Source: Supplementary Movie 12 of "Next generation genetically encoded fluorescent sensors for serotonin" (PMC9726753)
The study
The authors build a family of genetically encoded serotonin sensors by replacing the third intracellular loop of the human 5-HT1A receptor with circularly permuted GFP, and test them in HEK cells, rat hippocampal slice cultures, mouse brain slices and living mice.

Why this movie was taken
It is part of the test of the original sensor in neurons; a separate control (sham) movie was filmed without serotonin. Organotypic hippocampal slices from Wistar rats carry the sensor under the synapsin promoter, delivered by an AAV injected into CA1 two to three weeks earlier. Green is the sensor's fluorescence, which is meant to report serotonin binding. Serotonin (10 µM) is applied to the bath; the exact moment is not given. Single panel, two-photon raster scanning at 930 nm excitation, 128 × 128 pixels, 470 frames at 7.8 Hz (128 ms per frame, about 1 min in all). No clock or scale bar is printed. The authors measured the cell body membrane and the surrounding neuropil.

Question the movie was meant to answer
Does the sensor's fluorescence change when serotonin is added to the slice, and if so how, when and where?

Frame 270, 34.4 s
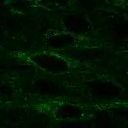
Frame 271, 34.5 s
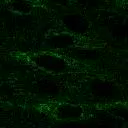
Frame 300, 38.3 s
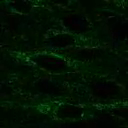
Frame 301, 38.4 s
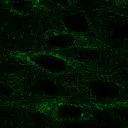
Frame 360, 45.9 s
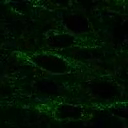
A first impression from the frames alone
A perinuclear sensor pool keeps its glow while the surface sensor goes dark. After the drop, long straight surface membranes nearly vanish, and what remains is a rounder ring tight around the nucleus plus filled proximal cytoplasm. My notes put the cytoplasm at roughly half to three quarters of baseline and the neuropil at a fifth to a quarter. The nuclei stay in register, and the cytoplasm fell at the drop and did not rise, so a depth shift or rapid uptake of surface sensor is unlikely. A modified receptor is made in the ER and passes through the Golgi, and charged serotonin crosses membranes slowly, so the likely reading is pre-existing intracellular sensor that does not see the bath. In practice the serotonin response inverts the contrast and maps immature or stored receptor in living neurons.

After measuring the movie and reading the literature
Sensor glow inside neurons survives serotonin
When serotonin reaches the slice the surface sensor goes dark within seconds, but in 5 of 7 cell bodies the glow next to the nucleus keeps more than half its brightness, probably because sensor inside the cell is not reached by serotonin in the half minute filmed.

What could not be tested comes first: no organelle or surface marker, permeant agonist or untransduced neuron was filmed, so the cause of the retained glow is inferred.

What is seen is clear. Serotonin darkens neuropil to 0.16-0.20 of baseline and bright membranes to 0.22. Next to the nucleus, 5 of 7 cell bodies keep 0.57-0.71, including the three the first reader named; one keeps 0.36, and one keeps 0.19, no more than its surface. The ratio map outlines whole cell bodies, so the pool is wider than a ring and differs between neighbours.

The plain artefacts do poorly. Nuclei hold position within 2 pixels and fine detail matches best at zero shift in somata and neuropil. Sham is flat. The interior pattern is there before serotonin (r = 0.81), and the pooled interior falls from 43.8 to about 34 without rising, so it was not made by receptor moving in. Nuclei lose 4.3 grey levels too, so part of the small interior loss is likely stray surface light. Some results are less tidy: apparent nuclear areas shrink and one box in the lowest cell rises late, while two shells slide down slowly.

HEK cells give mixed support. With bright interiors picked on the baseline image, 3 of 6 objects in Movie 1 keep 0.63-0.82 while rims fall to about 0.4; the other 3 do not, and 0 of 8 usable objects in Movie 2 do. Dim HEK interiors also keep more than the rim (0.44-0.78), which may be haze or background. A retained bright pool is therefore a feature of some cells.

The most likely reading is sensor already inside the cell, in the secretory pathway or stores, that bath serotonin does not switch within 30 seconds, about 75%. Autofluorescence is the main rival. Whether serotonin is absent there or the sensor cannot respond is open.

The paper shows this without saying so: after serotonin, Fig. 4a has neurons with glowing cell bodies, while the text stresses membrane localisation and plots dimming. The nearest known result is an internal opioid-receptor pool that a peptide agonist does not activate and a permeant one does; dopamine and 5-HT2A receptors offer relatives, and internal background from tagged membrane proteins is known. What is left is a per-cell measure for one sensor in one slice field: a real but ordinary caveat for users who average over whole somata.

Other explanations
1. Autofluorescence or other non-sensor light of the cell body, about 15%. For: perinuclear, serotonin-blind; HEK dim interiors also keep more than the rim. Against: late shell brightness differs 12-31 between neighbouring neurons, and retained patches in HEK cells are bright and seen only in some. Untested in the slice.
2. Depth shift, about 4%. For: apparent nuclear areas shrink. Against: centroids and fine detail in soma and neuropil stay registered; sham steady.
3. Fast internalisation of surface sensor, about 3%. For: one lowest-cell box rises late. Against: the same cell's shell falls, pooled interior only falls, pattern pre-exists; paper's 90 min exposure stays low.
4. Blur alone, about 3%: explains part of the interior loss, not the retention.
5. Within the main reading, sensor that meets serotonin but is immature and cannot respond cannot be separated from sensor that serotonin does not reach.

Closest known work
Nearest: PMC8208814 (opened). Newly synthesised delta-opioid receptor is retained inside neurons and NGF-treated PC12 cells; permeant SNC80, not peptide DPDPE, recruits the Nb39 sensor there within 120 s. Same: an internal GPCR pool silent to a surface-only ligand. Differs: opioid receptor, separate reporter, markers and permeant drug used.
PMC9098220 (opened): dopamine activates a pre-existing Golgi D1 pool in HeLa but not HEK293 cells, by OCT2. Differs: with a transporter the Golgi pool does respond.
PMC13209151 (opened; review): neuronal 5-HT2A overlaps Golgi; serotonin gains effects when let in by electroporation or SERT. Differs: 5-HT2A, indirect readouts.
PMC8163392 (opened): fluorescent-protein fusions of membrane proteins give high internal background because they are made and trafficked in the cell.
Left as new: a per-cell measure of retained glow for a 5-HT1A-based darkening sensor in slice neurons (5 of 7), without mechanism.

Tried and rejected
Depth shift, drift or bleaching (sham), repeated frames, internalisation, blur as sole cause. My first HEK boxes were hand-placed and gave 0.87, 0.78, 0.56, 0.49 and 0.87; replaced by interiors picked on the baseline image, which gave a weaker result, 3 of 6, and 0 of 8 in Movie 2. Two scripts stopped part way and were rerun. Timing of small cytoplasm boxes was too noisy.

